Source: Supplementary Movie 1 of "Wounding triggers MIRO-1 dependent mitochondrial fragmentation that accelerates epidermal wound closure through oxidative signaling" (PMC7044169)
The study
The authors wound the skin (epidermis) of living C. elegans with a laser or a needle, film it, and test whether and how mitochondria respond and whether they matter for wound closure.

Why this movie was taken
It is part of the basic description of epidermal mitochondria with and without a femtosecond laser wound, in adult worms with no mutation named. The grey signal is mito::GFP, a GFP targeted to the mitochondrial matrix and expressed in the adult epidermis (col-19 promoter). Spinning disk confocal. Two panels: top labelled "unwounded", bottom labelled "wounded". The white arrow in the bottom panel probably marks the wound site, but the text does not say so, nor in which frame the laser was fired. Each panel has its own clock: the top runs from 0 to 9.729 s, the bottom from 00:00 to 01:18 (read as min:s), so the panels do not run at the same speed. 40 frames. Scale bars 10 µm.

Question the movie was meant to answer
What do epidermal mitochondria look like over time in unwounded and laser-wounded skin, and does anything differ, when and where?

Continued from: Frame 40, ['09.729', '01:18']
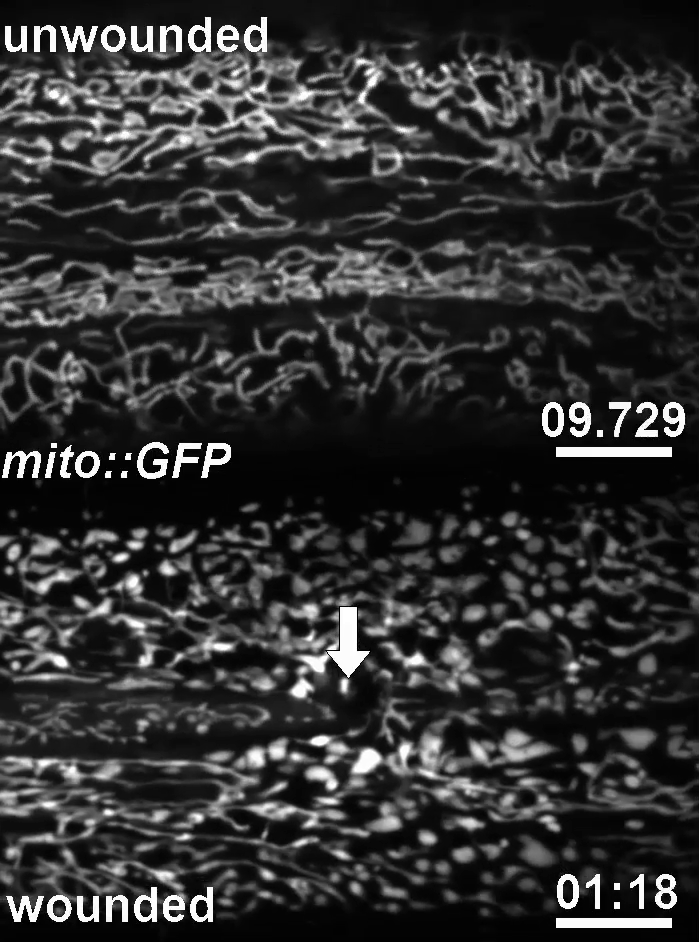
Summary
The adult epidermis is mostly a thin shared cytoplasm (hyp7) that must be repaired locally when punctured. Before injury, its mitochondria form long, branched tubules that barely change in 10 s. Between 00:10 and 00:12, the laser wound leaves a gap in matrix signal about 5 µm wide. Nearby tubules bead by 00:12 to 00:18, and by 00:28 round, swollen mitochondria extend 20 µm or more from it, an advance of roughly 1 µm/s. Within 8 µm of the wound, mean mitochondrial width rises from 0.55 to 0.78 µm.

Swelling then slows sharply, but margin tubules go on changing to about 00:48: an arched one is cut in two by 00:38, and thick tubules 20 to 30 µm away shorten. Later change is no larger than focus could explain. At 00:54 the skin shifts and shortens slightly, probably as body-wall muscle contracts, and slowly relaxes by about 01:12 with the mitochondria still in order. No clear refusion, gathering at the gap or closure follows by 01:18. Calcium entering the cytoplasm could drive both division and matrix swelling, but neither calcium nor the fission machinery is shown.

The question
Unwounded mitochondria stay tubular, with slight flexing, from 0 to 9.7 s. Wounded epidermis differs clearly: its mitochondria fragment and swell within seconds, starting beside the wound and spreading tens of micrometres, while some bands stay tubular. The movie answers this clearly for the fast phase: 00:00 to 00:10 give the animal's own baseline, 00:12 to 00:18 show onset and 00:28 shows the spread. For later times this control alone is too short, but a companion recording of unwounded epidermis (Movie 8, another matrix marker) stays tubular for about 4 min, so imaging alone is an unlikely cause. With one animal per panel, it cannot show reproducibility, mechanism or any role in closure.

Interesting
1. Swelling and fragmentation may be separable. In the dim band ending at the gap, mitochondria near the wound become small beads by 00:14 with little swelling, whereas across its border they balloon; elsewhere a ring swells shut without being cut. The band may be another compartment, such as the seam. Moderately sure; image with seam and membrane markers. Loss of the fission protein DRP-1 does not prevent wound-induced fragmentation in this epidermis (PMC9712903), so classical fission may not be the cutter; the calcium-sensing MIRO-1 is a better candidate.

2. A branched cluster beside the gap stays thin through 01:18, while mitochondria farther away swell. It was joined to the network at 00:12 and became isolated by 00:28 as its neighbouring loops rounded up. It may lie in another cell or layer, or take up less calcium. Sure it persists, unsure why; test with z-stacks and matrix calcium sensors.

3. Bodies near the wound become slightly narrower on average, from 0.78 µm at 00:38 to 0.72 µm at 01:18, and one beside the gap dims between 00:38 and 00:48. This could be early deswelling, loss of matrix contents, crowding as the animal moves, or a focus shift. Low confidence; test with longer volumetric imaging, a membrane-potential dye and a cytosolic marker.

